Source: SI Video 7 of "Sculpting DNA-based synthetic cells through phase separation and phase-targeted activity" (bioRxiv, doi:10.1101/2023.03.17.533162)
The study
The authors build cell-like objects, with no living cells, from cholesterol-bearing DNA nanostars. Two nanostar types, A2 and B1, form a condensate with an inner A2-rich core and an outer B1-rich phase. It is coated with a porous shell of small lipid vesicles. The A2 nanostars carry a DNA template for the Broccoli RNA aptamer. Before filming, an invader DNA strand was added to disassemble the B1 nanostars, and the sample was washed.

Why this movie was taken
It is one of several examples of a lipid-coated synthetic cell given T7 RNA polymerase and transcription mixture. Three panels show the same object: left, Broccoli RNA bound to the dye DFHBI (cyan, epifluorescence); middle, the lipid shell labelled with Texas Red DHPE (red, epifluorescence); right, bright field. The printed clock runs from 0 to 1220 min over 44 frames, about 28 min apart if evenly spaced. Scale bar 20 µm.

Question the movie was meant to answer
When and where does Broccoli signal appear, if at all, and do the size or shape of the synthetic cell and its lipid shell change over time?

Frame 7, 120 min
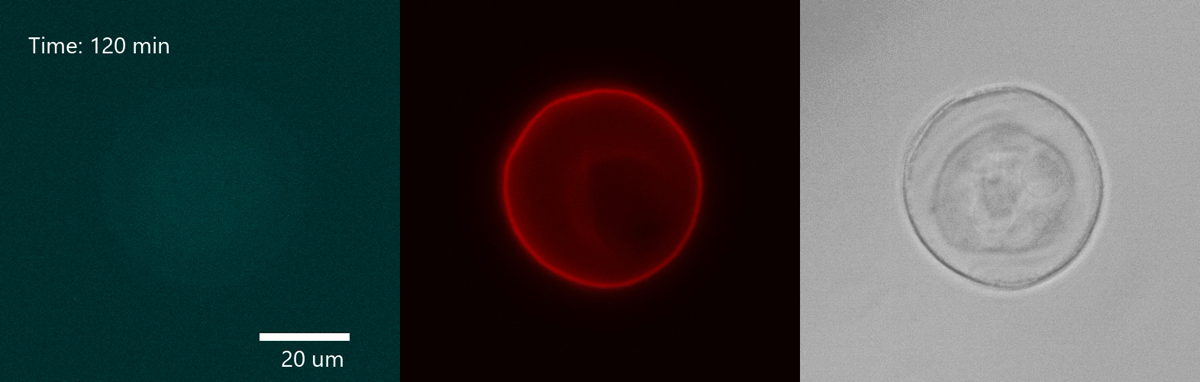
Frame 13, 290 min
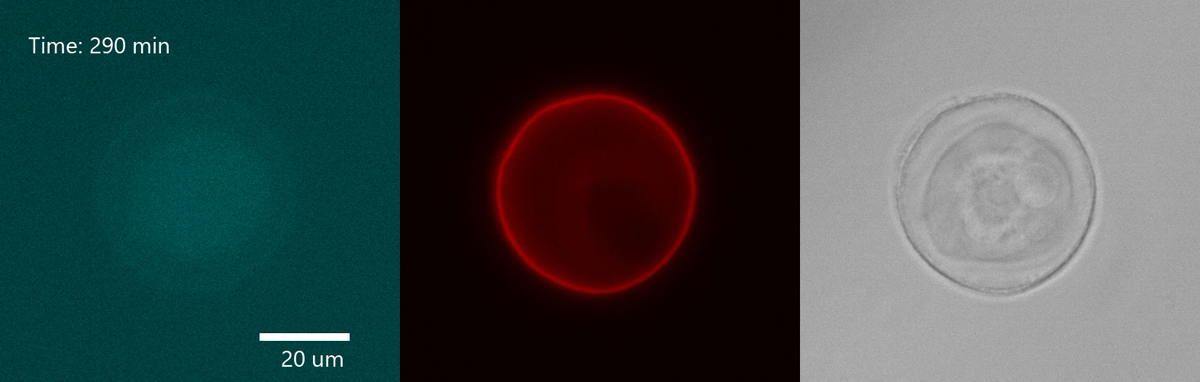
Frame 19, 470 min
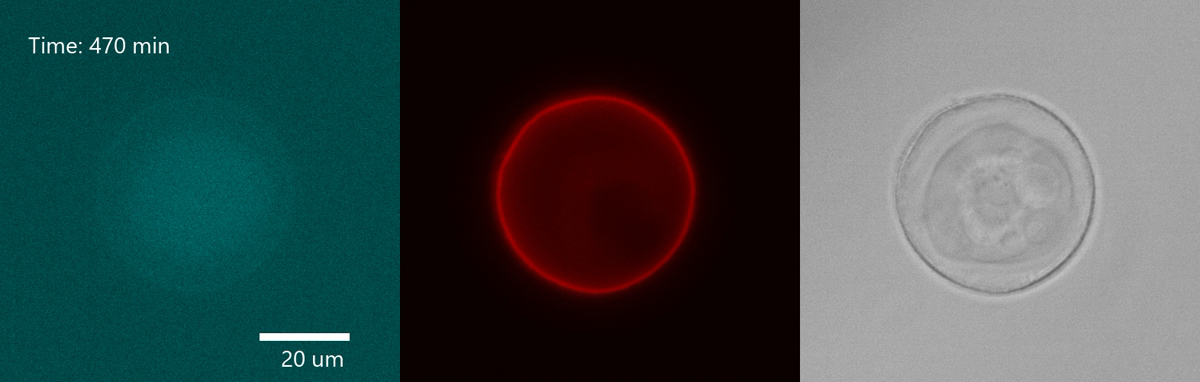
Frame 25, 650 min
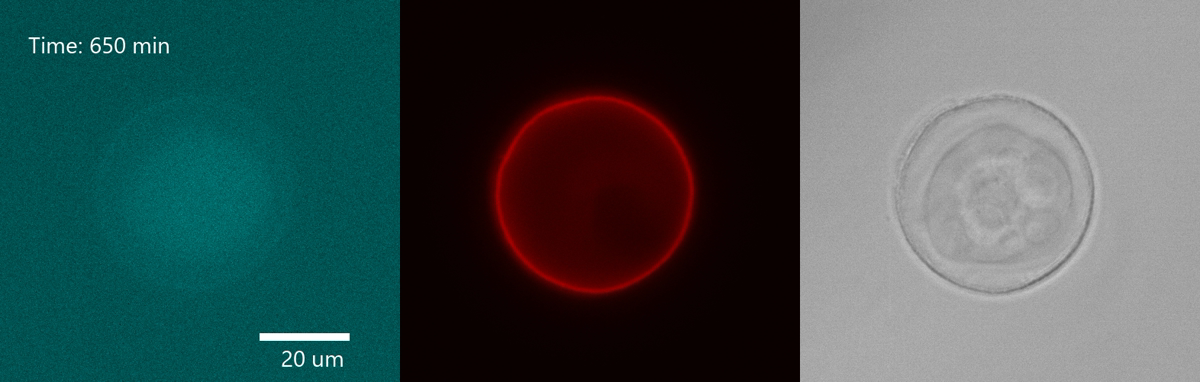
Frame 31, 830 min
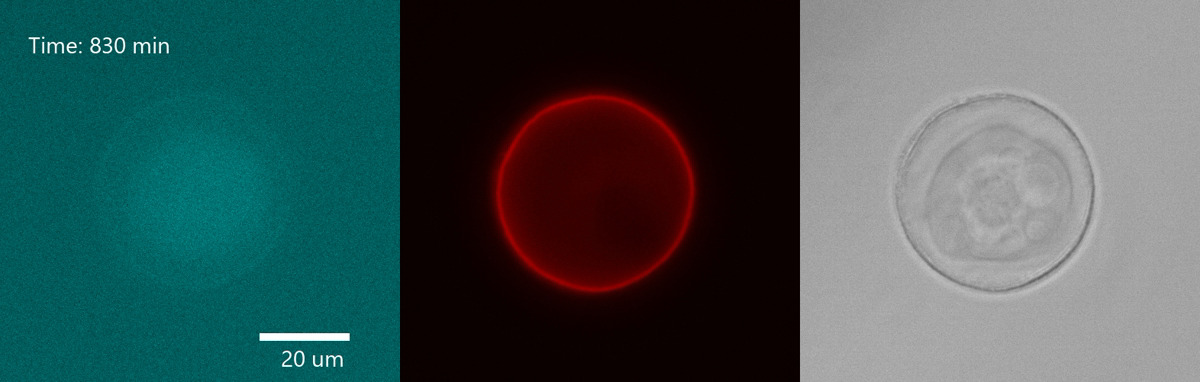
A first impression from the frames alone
The core neither rotates nor wanders for about 18 h, so the apparently empty lumen may be a gel or the core may be tethered. Frames: after reinflation the angular core keeps its orientation, pocket arrangement and off-centre place relative to the shell in every sampled frame. Established knowledge: by a Stokes-Einstein estimate for a free sphere of about 15 um radius in water, rotation of roughly tens of degrees and micrometre-scale movement are expected per half-hour frame, though drag near a wall would lower this. Inference: the space left by B1 may not be plain fluid. Residual B1 network, nanostar or cholesterol tethers to the shell, or adhesion of the core to the lower shell could hold it. A remaining gel would also affect RNA escape and shell mechanics.

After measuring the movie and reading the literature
Synthetic cell core does not spin freely
In 3 of 3 filmed artificial cells the inner DNA core turned far less, relative to its lipid shell, than a free body of its size should over many hours, so something probably holds it; the leftover DNA mesh described by the authors may be the cause, but no film tests that.

The first reader noticed that the A2 core keeps its orientation and place after the shell reinflates, and suggested a gel-filled lumen or a tethered core. Cause cannot be tested here: A2 is unlabelled, there is one focal plane, no tracer and no known free core.

The observation holds. In the main movie the core stays within 1 degree of frame 19 over frames 7-44; the method recovers imposed rotations from 2 to 120 degrees. The small jitter is shared with the shell (r=0.98 bright-field rim, 0.90 red lipid channel), leaving 0.12 to 0.24 degrees of relative scatter. Position is less fixed: the core drifts about 1 µm relative to the shell, with no plateau, while it swells and then shrinks slightly.

The physics needs splitting. A dense core should sink and sit in the shell's bowl; its sideways wander would be at most about 0.3 µm for plausible densities. Not wandering is ordinary. Rotation differs: a 12-15 µm sphere in water, even touching a wall without sticking, should turn 22-31 degrees per half hour. The core turns far less, so it is probably held by adhesion, tethers or a mesh, with a very viscous lumen a weaker option.

Two sister movies agree on rotation (3 of 3 cells in all). In video 6 the core turns under 1 degree. In video 5 the object turns by tens of degrees and the core follows a tag on the shell (r=0.98, slope 0.85). That shows rotation would be seen; it is not proof of a solid link, since fluid also carries a core round. Against tight locking, the video 5 core-tag difference grows by 6-9 degrees late, and the core shifts by several pixels in both movies. Shrinkage or a roll out of plane may explain part of this.

The paper supplies the likely cause. After B1 removal some A2 collapses into a low-density mesh around the core, may pull on the lipid layer, and swells on transcription. Figure 4 draws it reaching the shell; Figure S10 shows labelled A2 outside the dense cores of other cells. The authors did not treat the lumen as plain fluid. They did not measure core rotation. A mesh immobilising dense bodies is known from oocyte nuclei (PMC4649616).

Verdict: the lack of free rotation is real in 3 of 3 cells; the explanation is largely the authors'. New is only the measurement. Whether the link spans the gap or is local contact remains open.

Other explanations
1. Core stuck only where it touches floor or side, fluid lumen: about 0.35 overall. Fits all 3 cells; not separable from a mesh (about 0.45 overall) in one focal plane.
2. Very viscous but not solid lumen: about 0.1. Needs viscosity thousands of times water if 0.4 deg per 30 min is read as free diffusion (ratio 2e-4). The drift without plateau is in its favour.
3. Free heavy core resting on the shell floor: about 0.07. Gravity does explain the lack of wandering (density excess 5-50 kg/m3: height 0.6-11 nm, wander 0.06-0.33 µm), so the first reader's micrometre-wander argument fails. It does not explain the lack of rotation unless an irregular core is blocked by friction.
4. Registration blindness or display artefact: about 0.02. Imposed and real rotations are recovered.
5. Stage or whole-field rotation giving the shared +/-1 deg: possible, does not alter the relative result.

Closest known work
Nearest: source preprint 10.1101/2023.03.17.533162 (opened). Same cell, residual A2 mesh and its coupling to the shell described. Left as new: only the measurement of core-shell rotation and drift in 3 cells.
PMC4649616 (opened): a weak actin mesh in Xenopus oocyte nuclei keeps nuclear bodies from sedimenting. Same idea of a mesh immobilising dense bodies; differs in living material and in measuring creep and sedimentation, with the mesh tested by disruption.
Search results only, not opened: PMC9523701, membraneless DNA artificial cells with concentric domains; PMC10275875, DNA nanostar droplets with vacuoles; PMC10466294, hydrogel artificial cells with embedded organelles.

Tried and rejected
Lumen texture persistence as a gel test: correlation in the free sector falls from 0.86 (one frame) to 0.06 (20 frames); bands look like defocus fringes, and the region just outside the shell also correlates (0.46). Not diagnostic and no support.
Lack of wandering as evidence for tethering: rejected on gravity.
Co-rotation in video 5 as proof of a solid link: rejected, fluid would also carry the core.
First rotation-correlation script failed on a coding error, rerun.
Video 5 core shift of about 11 px coincides with whole-object movement and image change, possibly a roll out of plane; not claimed as core migration, but listed against positional locking.

